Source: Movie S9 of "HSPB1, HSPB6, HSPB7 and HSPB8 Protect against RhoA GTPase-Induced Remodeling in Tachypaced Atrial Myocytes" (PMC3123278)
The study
The authors use HL-1 cells, a line derived from adult mouse atria, as a culture model of atrial fibrillation. They pace the cells electrically at a fast rate (4 Hz, "tachypacing") or a normal rate (1 Hz), overexpress each of the ten human small heat shock proteins (HSPB1 to HSPB10) in turn, and examine calcium signals, actin and RhoA activity.

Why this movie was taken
It is one of a series with one movie per condition. These cells were transiently transfected with HSPB7 and tachypaced at 4 Hz for 8 hours before filming. They are loaded with the calcium dye Fluo-4 (green, brighter when calcium rises) and filmed live with a spinning-disc (Nipkow) confocal microscope, 40x objective, at 37°C; the methods say recordings were made during 1 Hz stimulation. Single panel, 200 frames. The caption gives 2 ms between frames, but no clock is printed, so the real duration is unsure. No scale bar.

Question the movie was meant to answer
What do the calcium signals of HSPB7-overexpressing cells look like after 8 hours of tachypacing?

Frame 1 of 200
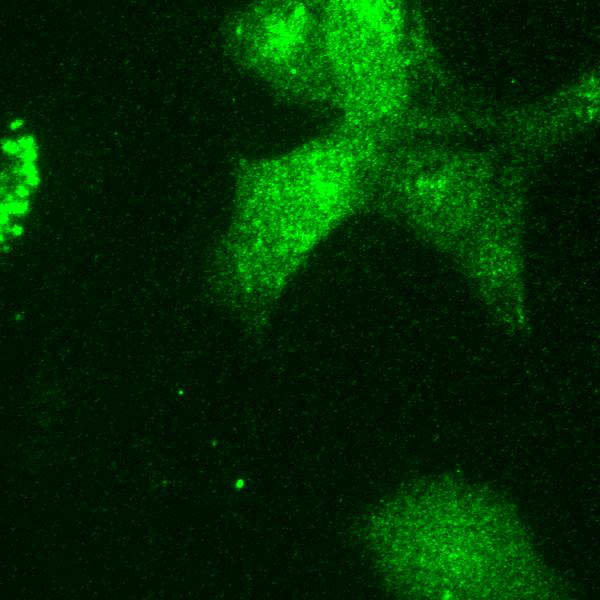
These HL-1 atrial myocytes convert each electrical stimulus into a calcium transient: depolarisation opens L-type channels, the entering calcium triggers ryanodine receptors to release more from the sarcoplasmic reticulum, and SERCA and the sodium-calcium exchanger then clear it. In other work on this model, hours of tachypacing shrink that transient, partly through loss of L-type channels and damage to the contractile and actin machinery. The test here is whether cells given HSPB7, a small heat shock protein abundant in heart, still release and clear calcium after 8 hours at 4 Hz. Transfection was transient and no marker identifies expressing cells, so some may lack the extra protein.

Several spread cells meet at a narrow junction, where gap junctions could pass excitation between them, while another cell lies apart and must respond on its own. Fluo-4 fills their cytoplasm diffusely, brighter in some cells and in central patches, which may reflect thickness or dye loading as much as calcium. One frame cannot say whether they are at rest or mid-transient; only a change within the same cell will. The cell at the edge holds its dye in intense clumps, probably trapped in organelles of a stressed or dying cell, and is a poor calcium reporter.

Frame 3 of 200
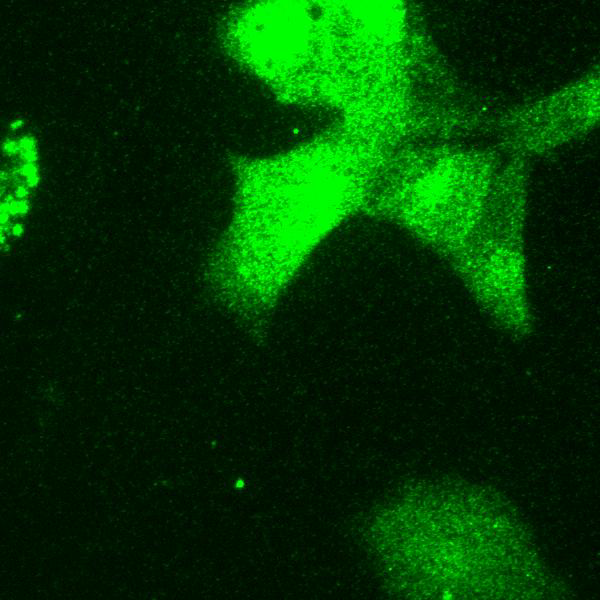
The connected myocytes are releasing calcium: Fluo-4 brightens throughout the group within two frames, so frame 1 caught them before or very early in a transient. The upper cells and the left-hand cell below them make most of their rise by frame 2, while the right-hand cells and the outlying process climb more gradually and gain much of theirs by frame 3. Such near-synchrony fits a shared action potential triggering sarcoplasmic reticulum release, either through gap junctions or because the stimulus reached every cell directly. The lag could reflect conduction delay or slower release in those cells.

The isolated cell shows no upstroke with them, so it was not excited at the same moment or responds too weakly or slowly to show yet; it may also lack HSPB7. The clumped cell is unchanged too, which rules out a general change in illumination. Saturation hides the true peak in the brightest cells. A rise taking only 2-4 ms would be unusually fast for a whole-cell transient, so the real frame interval is probably longer than captioned.

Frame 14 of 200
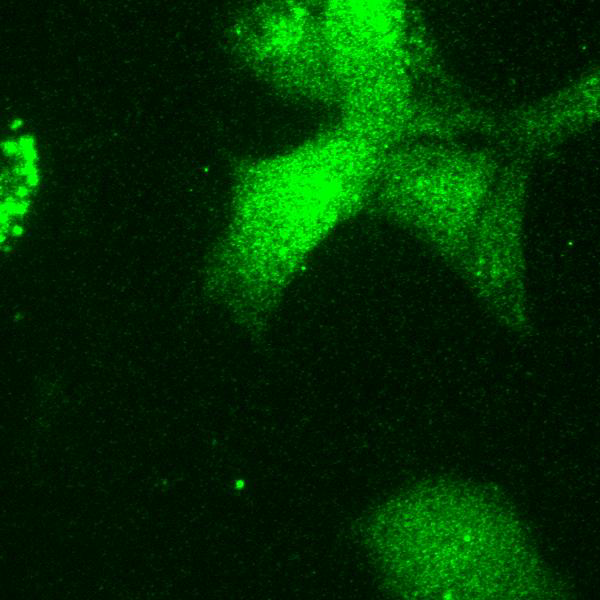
The connected myocytes have passed their calcium peak and are now clearing it: SERCA is probably pumping calcium back into the sarcoplasmic reticulum while the sodium-calcium exchanger expels the rest. The group is brightest around frames 4-5, then fades over the following frames, so the rise took a few frames and the decline takes many more. That asymmetry is typical of fast channel release followed by slower pumping.

Recovery differs between places. The upper left cell loses half its rise by frame 6, and the thin far end of the lower left-hand cell and the right-hand cell's central patch by about frames 8-9, so their cytoplasm clears at similar rates. The broad middle of the lower left-hand cell and an oval beside the right-hand patch stay high until about frame 14. Slow nuclear calcium could explain this, though saturation hides the early decline in the left-hand cell.

The isolated cell is not silent: its Fluo-4 rises by about a tenth around frame 6, a small calcium rise that the clumped cell does not share. Without control cells here, this recovery cannot be credited to HSPB7.

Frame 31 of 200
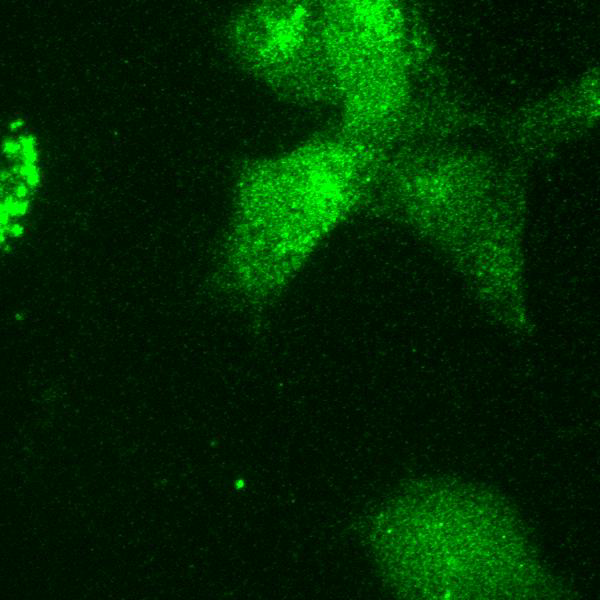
The connected myocytes keep clearing calcium, and the decline slows as they approach rest, as expected when SERCA and the exchanger have less calcium left to move. The lower left-hand cell, the last to recover, loses its broad saturated area mainly by about frame 23 and then fades more gradually. The upper cell and the narrow junction dim alongside it, while the right-hand cells, already low, change less. No new release interrupts the decay.

As the cytoplasm darkens, compact central patches remain in the lower left-hand, right-hand and upper left cells. They probably reflect the thicker region around the nucleus, slower nuclear calcium decay or dye held in organelles, so they are weak evidence for incomplete clearance.

The isolated cell drifts back down by about a tenth, so its small earlier rise was a brief calcium event, with a slow decay, rather than a lasting shift. At 2 ms per frame, release and most recovery would take about 60 ms, much faster than HL-1 transients usually run, which strengthens the doubt about the captioned interval.

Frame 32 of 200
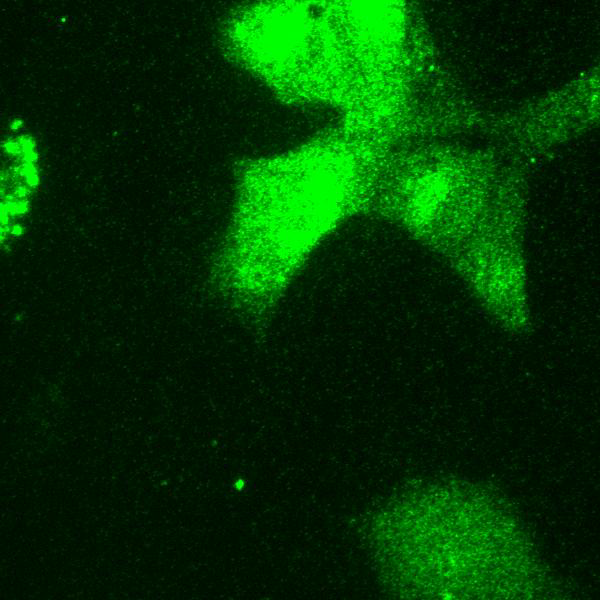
The connected myocytes fire a second calcium transient: within one frame Fluo-4 brightens sharply in the upper cells and the lower left-hand cell, so ryanodine receptors have recovered and the sarcoplasmic reticulum has refilled enough to release again. The right-hand cells rise less, mainly in the central patch and far tip, and the outlying process barely changes. This repeats the earlier order, which suggests a fixed difference in conduction or release rather than chance.

The right-hand central patch brightens at once with the transient, so it holds calcium-responsive dye; this favours thick, dye-rich cytoplasm with prompt release over dye trapped in organelles. A nucleus would be expected to rise late.

The isolated cell does not join this upstroke, nor does the clumped cell, so the rise is not a change in illumination.

The two upstrokes lie about 30 frames apart. If each answers a 1 Hz stimulus, a frame lasts roughly 33 ms, not 2 ms, though spontaneous firing cannot be excluded.

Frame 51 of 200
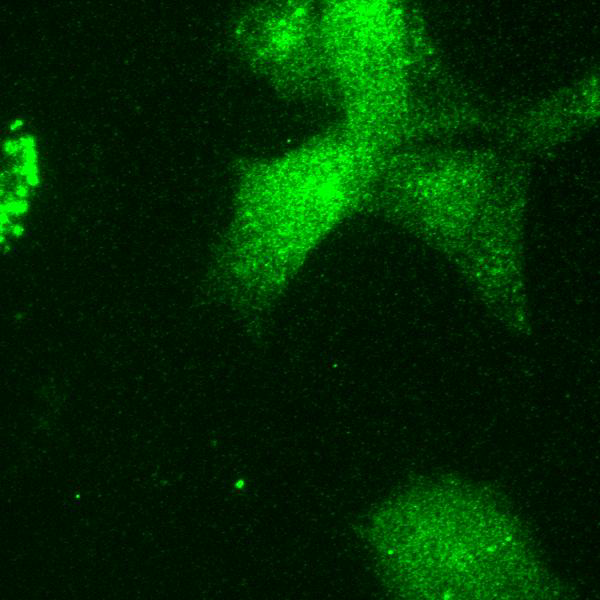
The connected myocytes complete the second release and then clear it, so the sarcoplasmic reticulum can cycle calcium on consecutive beats. The outlying process responds far more strongly than on the first beat: its calcium signal almost quadruples by about frame 36, against less than a threefold rise before, and its outer part stays high for several frames. Release there is evidently variable and recruits more of the process on this beat.

The upper left cell has already dimmed strongly by frame 38, while the lower left-hand cell keeps a broad saturated area until about frame 45 and then fades. In the right-hand cell, the compact patch leads the rise, but by frame 38 the signal is broader and the patch no longer stands out. An oval beside the patch rises late and fades slowly, as nuclear calcium does in other heart cells (PMC6373492), so the patch is probably cytoplasm next to the nucleus. An overlapping cell is also possible.

The isolated cell brightens by about a tenth around frame 42, some ten frames after its neighbours fired, and then declines. This weak event is poorly timed to the group's beat, so it may be spontaneous. No third release has begun in the group.

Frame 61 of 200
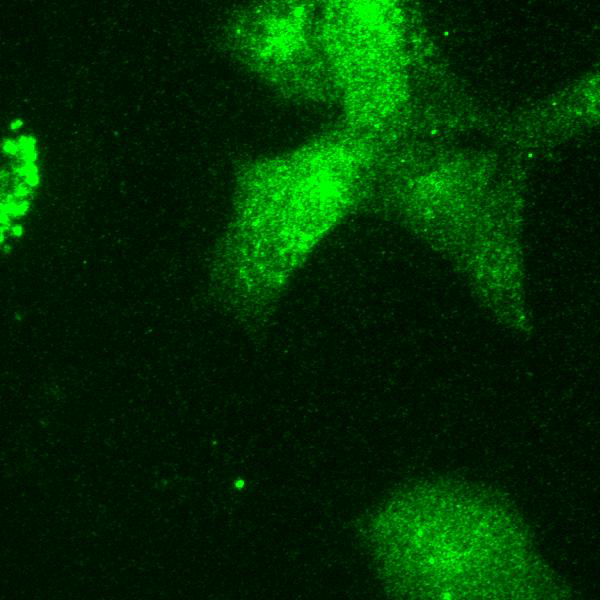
The connected myocytes are near the end of their second recovery, with SERCA and the exchanger probably removing the last of the released calcium. Fluo-4 drifts down slightly in the lower left-hand and right-hand cells until about frame 59, and no full release interrupts this low phase. The sarcoplasmic reticulum therefore seems to hold its calcium between beats, at least without leaks large enough to see here.

At frame 61 the upper left cell and the far end of the lower left-hand cell rise by nearly a fifth above the preceding frames, several times their usual variation once the illumination flicker shared by all cells is allowed for. The same two places rose similarly at frame 31, just before the second upstroke, while the right-hand cells and the outlying process did not. This is probably the first trace of the third release, so these two cells lead the group by a fraction of a frame.

The isolated cell has declined back to its low level. The right-hand cell's central patch is still visible at low calcium, so part of it is probably a standing difference in thickness or dye content rather than local release alone.

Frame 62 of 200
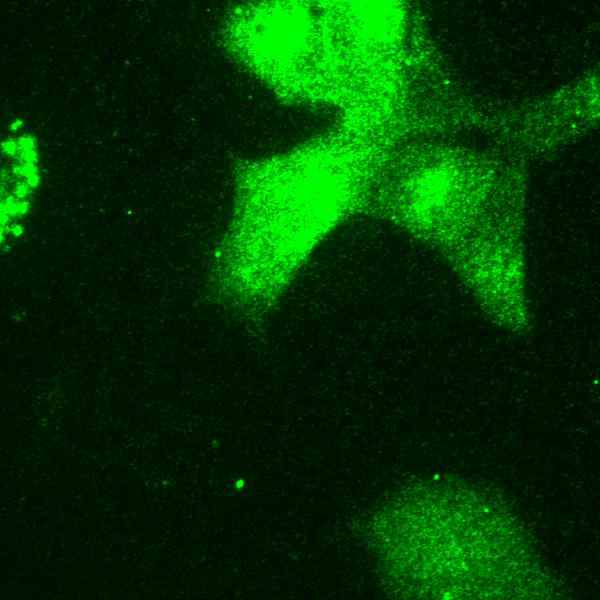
The connected myocytes fire a third calcium transient, so the sarcoplasmic reticulum has again refilled and its ryanodine receptors have recovered in time. Within one frame Fluo-4 jumps in both upper cells, through the narrow junction and across the lower left-hand cell, including the two places that were already rising at frame 61. This upstroke comes 30 frames after the last, as that one did after the first. Companion recordings of other HL-1 cultures in this study keep the same 30-frame rhythm, which is hard to explain by spontaneous pacemakers and strongly favours capture of a shared 1 Hz stimulus.

The right-hand cell again starts in its compact central patch and far tip while the cytoplasm between them rises less, and the outlying process hardly changes. This repeated pattern makes a chance focal shift less likely and fits fixed early-release sites, or an overlapping faster cell at the patch.

The isolated cell does not join this upstroke, so it is not excited in step with the group.

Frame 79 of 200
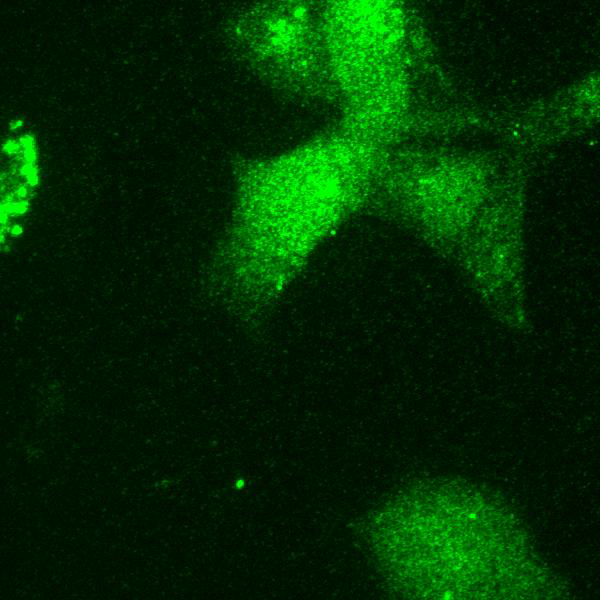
The connected myocytes complete their third release and then clear it, but the outlying process largely fails: its calcium signal rises by only about 0.7-fold, against threefold on the beat before. The stimulus or excitation still reaches it, since a small rise remains, so release inside the process is probably what varies, perhaps because a large release leaves its store or channels unready. In contrast, the upper left cell, the far end of the lower left-hand cell and the far right-hand tip reach nearly the same levels as before.

The lower left-hand cell is broadly saturated at frame 65 and shrinks to a small bright core by frame 79. The upper left cell has already dimmed strongly by frame 68, so its faster clearance is a stable trait.

In the right-hand group, calcium spreads out from the early patch by frame 65 and is nearly even by frame 68, which fits local release followed by spread or later recruitment of the surrounding cytoplasm. A darker diagonal seam now separates this region from the far tip, so the tip probably belongs to a slender neighbour, and the two early sites may lie in different cells.

The isolated cell brightens again by about a tenth near frame 70, eight frames after the group's upstroke.

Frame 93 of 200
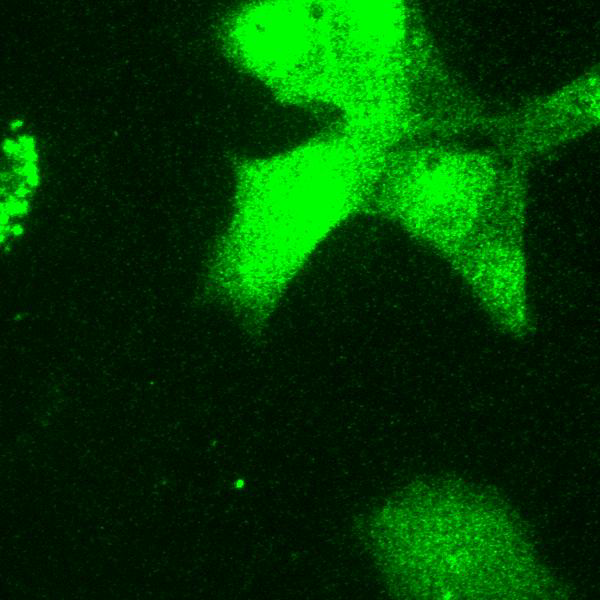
The connected myocytes clear the rest of their third transient and then release calcium a fourth time, so their sarcoplasmic reticulum still refills between beats. Fluo-4 falls slowly in the lower left-hand and right-hand cells to about frame 90, apart from a brief flicker at frame 81. The upper left cell and the far end of the lower left-hand cell begin to rise at frame 91, by about a third, and the release becomes general at frame 92. By frame 93 both upper cells and most of the lower left-hand cell are saturated. The roughly 30-frame rhythm therefore holds, as expected for cells that follow every stimulus.

The right-hand group again brightens most in its rounded central region and far tip, with a dimmer diagonal band between them. This supports two neighbouring cells that each release calcium, while the outlying process has risen only modestly.

Small dark spots stand out in the bright upper and right-hand cells, probably vacuoles or organelles that exclude the dye. The isolated cell's small third rise fades slowly over this interval, and the cell does not brighten sharply at the upstroke. It therefore can raise its calcium, but weakly and out of step; whether it lacks excitation, releasable calcium or HSPB7 remains unknown.

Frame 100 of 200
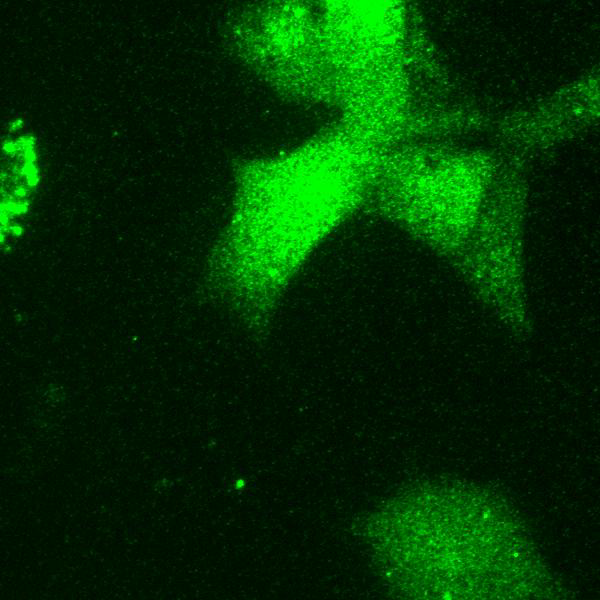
The connected myocytes have passed their fourth calcium peak and are clearing it, each at its own pace, as SERCA and the exchanger outpace the fading release. The upper left cell loses most of its saturation by about frames 97-98, while its upper right neighbour stays bright. The lower left-hand cell keeps a broad saturated area longest, shrinking clearly only by frame 100. This order matches earlier beats, so the differences are probably properties of the cells, although saturation still hides when the brightest ones begin to decline.

In the right-hand group, the far tip is bright at frames 94-95 and fades by frame 98, whereas the rounded cell stays bright and its calcium evens out toward a sharp straight border. That border and the different decay times strengthen the reading of two adjoining cells; calcium does not visibly equalise across it. The oval next to the border fades slowest, so slow nuclear calcium may add to the step. The outlying process peaks at frame 94, higher than on the third beat but far below the second, and dims by frame 100. The isolated cell shows no clear rise in this interval.

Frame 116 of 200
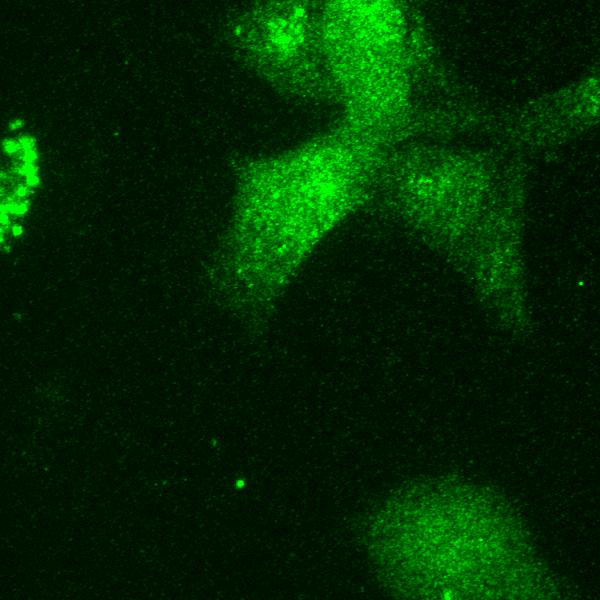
The connected myocytes spend this interval clearing their fourth transient, with SERCA and the exchanger probably bringing calcium close to its resting level. The lower left-hand cell's saturated core shrinks mostly by about frame 108, then fades more slowly to a few bright specks by frame 116. The upper right cell and the narrow junction dim alongside it. A slight brightening around frame 113 is gone by frame 116 and is no larger than earlier flicker, so I see no extra release between beats.

The straight border in the right-hand group weakens as the rounded cell dims toward the level of its neighbour. Much of the step was therefore a difference in calcium between two cells recovering at different speeds, which fits the two-cell reading. The rounded cell still stays about twice as bright, so thickness or dye loading contributes too.

As its cytoplasm darkens, the upper left cell keeps bright granules, probably dye held in organelles rather than uncleared cytosolic calcium. The isolated cell stays slightly raised until about frame 104 and then declines by roughly a tenth, so any rise on this beat was weaker than its earlier ones.

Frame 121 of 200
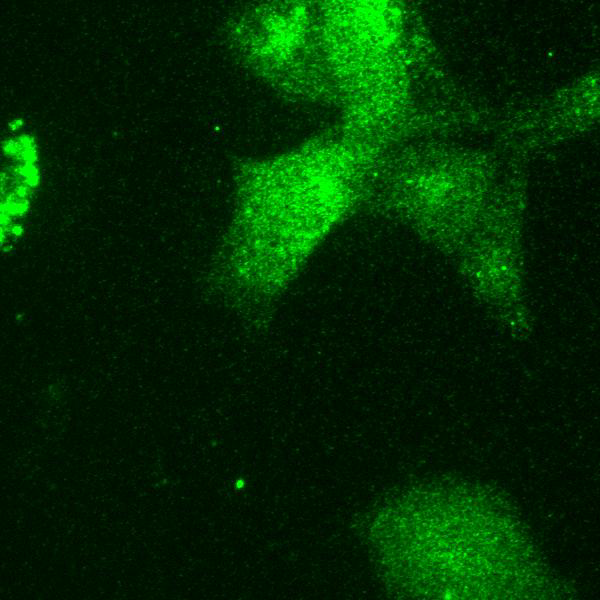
The connected myocytes are between beats, with calcium low and nearly steady, so SERCA and the exchanger have finished most of their visible work and release has largely stopped. Fluo-4 in the middle of the lower left-hand cell and in the right-hand cells only wavers, a little dimmer at frame 120 and brighter at 121, a change no larger than the shared flicker.

At frame 121 the upper left cell's cytoplasm and the far end of the lower left-hand cell brighten by about a sixth, several times their frame-to-frame variation, while the other cells do not. The same places rose one frame before the second, third and fourth upstrokes. The 30-frame rhythm predicts the next release at about frame 122, so this is probably the first trace of release in the cells that fire earliest.

The slender right-hand cell shows scattered bright specks that differ from frame to frame. Local calcium sparks are possible, but isolated specks also flash outside the cells, so detector noise is at least as likely. The isolated cell is now at its lowest level.

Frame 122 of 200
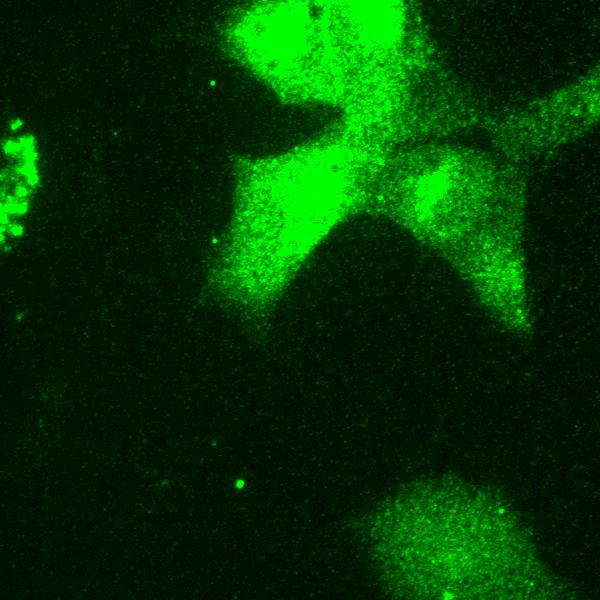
The connected myocytes fire a fifth calcium transient exactly when the 30-frame rhythm predicted, so L-type entry and ryanodine receptor release are still being triggered on every beat seen so far. Within one frame Fluo-4 saturates much of both upper cells and the core of the lower left-hand cell, whose far end rises less. The outlying process gains only a little, so it is again late.

The rounded right-hand cell starts once more in a compact, slanted patch while its surrounding cytoplasm rises weakly. A site that leads on beat after beat probably has denser release channels or stronger triggering, though an overlapping early-firing cell would look the same.

The slender neighbour brightens diffusely, and the specks seen at frame 121 do not grow into release sites, which favours detector noise over sparks. The isolated cell stays flat. Steady capture shows that calcium cycling works after tachypacing, but not that HSPB7 preserved it.

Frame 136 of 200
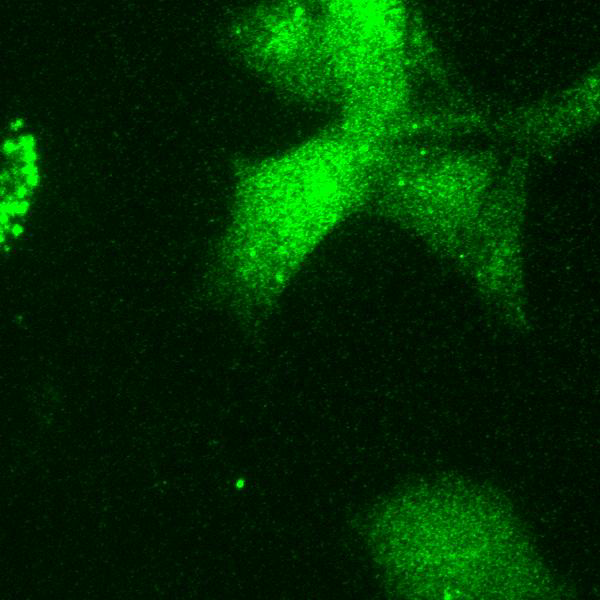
The connected myocytes finish their fifth release and clear most of it, so the sarcoplasmic reticulum again reloads on schedule, with no extra release between beats. The outlying process peaks late, near frame 125, with an intermediate response: larger than on the third beat but much smaller than on the second, so its release keeps varying. The upper left cell has dimmed by frame 127 and shows its granules by 129, whereas the lower left-hand cell stays broadly saturated until about frame 134 and shrinks to a small core by 136. Differences in SERCA or exchanger activity could explain this, but so could dye loading or slow nuclear calcium.

In the rounded right-hand cell, the slanted patch loses its contrast by frame 124 as the surrounding cytoplasm brightens, and by 127 calcium fills the cell up to its straight border. A local source feeding or triggering its surroundings would do this, although a brief signal from an overlapping cell remains possible. The slender neighbour fades sooner, so the two again recover separately.

The isolated cell rises by about a tenth around frame 126, over several frames, and then declines slowly: a small calcium event of its own, a few frames behind the group's upstroke.

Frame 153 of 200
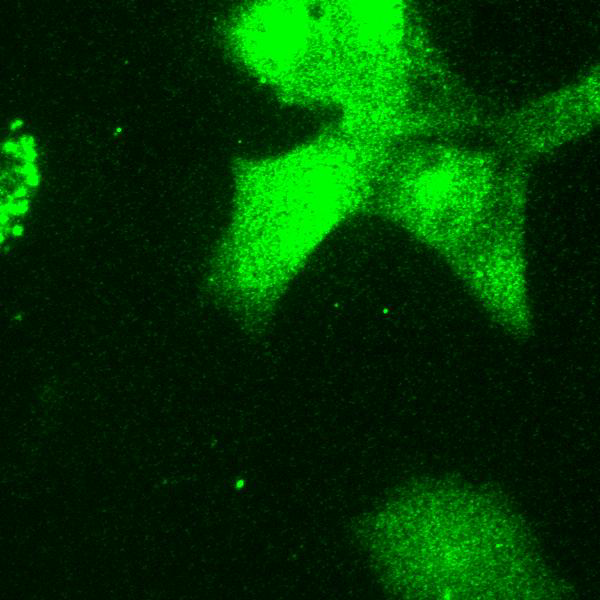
The connected myocytes bring calcium down from their fifth beat and then release it a sixth time, so the sarcoplasmic reticulum still reloads within each cycle. Fluo-4 falls slowly in the lower left-hand cell, leaving a small bright core, and changes little elsewhere in the group through frame 150. The upper left cell and the far end of the lower left-hand cell again start at frame 151, and the release is general at 152, as the 30-frame rhythm predicts. By frame 153 both upper cells and much of the lower left-hand cell are saturated.

The rounded right-hand cell again rises most in its central patch, which barely stood out at frame 150, while the slender neighbour brightens at its tip and the outlying process more modestly. The patch therefore gains calcium signal with each beat on top of any standing dye.

No beat has been skipped. The unsaturated parts of most cells vary little, with no strong-weak alternation, but the outlying process has already varied about fourfold without a simple pattern.

The isolated cell brightens by about a tenth near frame 149, before the group fires. A response to this stimulus cannot come first, so its small calcium events are probably spontaneous or set by something else.

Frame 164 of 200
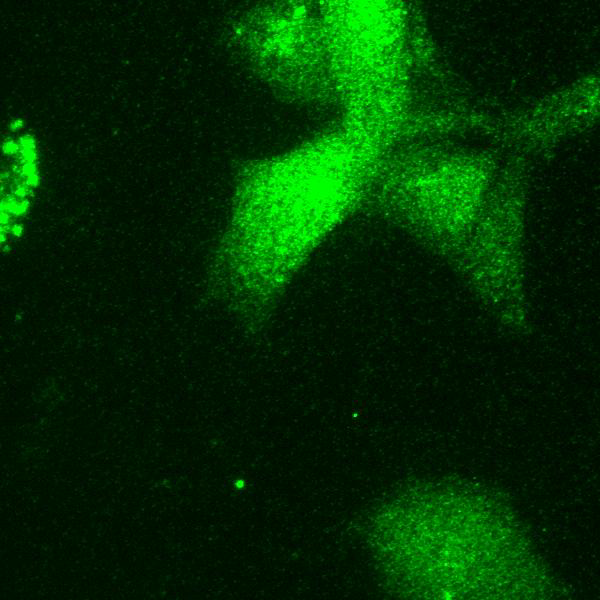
The connected myocytes complete their sixth release by about frame 155 and then clear it, with uptake and extrusion again outpacing release before the next beat is due. The upper left cell loses most of its saturation by frame 157 and shows its granules by 159, while the upper right cell and the lower left-hand cell stay bright. The latter's saturated area shrinks to a core by frame 164. The same order after six beats points to stable differences between these cells rather than progressive failure of one of them. The outlying process peaks at frame 154 with another small, brief response.

In the rounded right-hand cell, the early patch merges into a broader signal between frames 155 and 157, so the surrounding cytoplasm again catches up late. The slender neighbour fades sooner, leaving the straight border visible.

A dim strand runs from the narrow junction toward the outlying process. It may belong to that process and carry excitation to it, but overlap is possible. The dip at frame 160 and partial rebound at 162 look like flicker, not renewed release. The isolated cell's small rise, which began before this beat, fades slowly here.

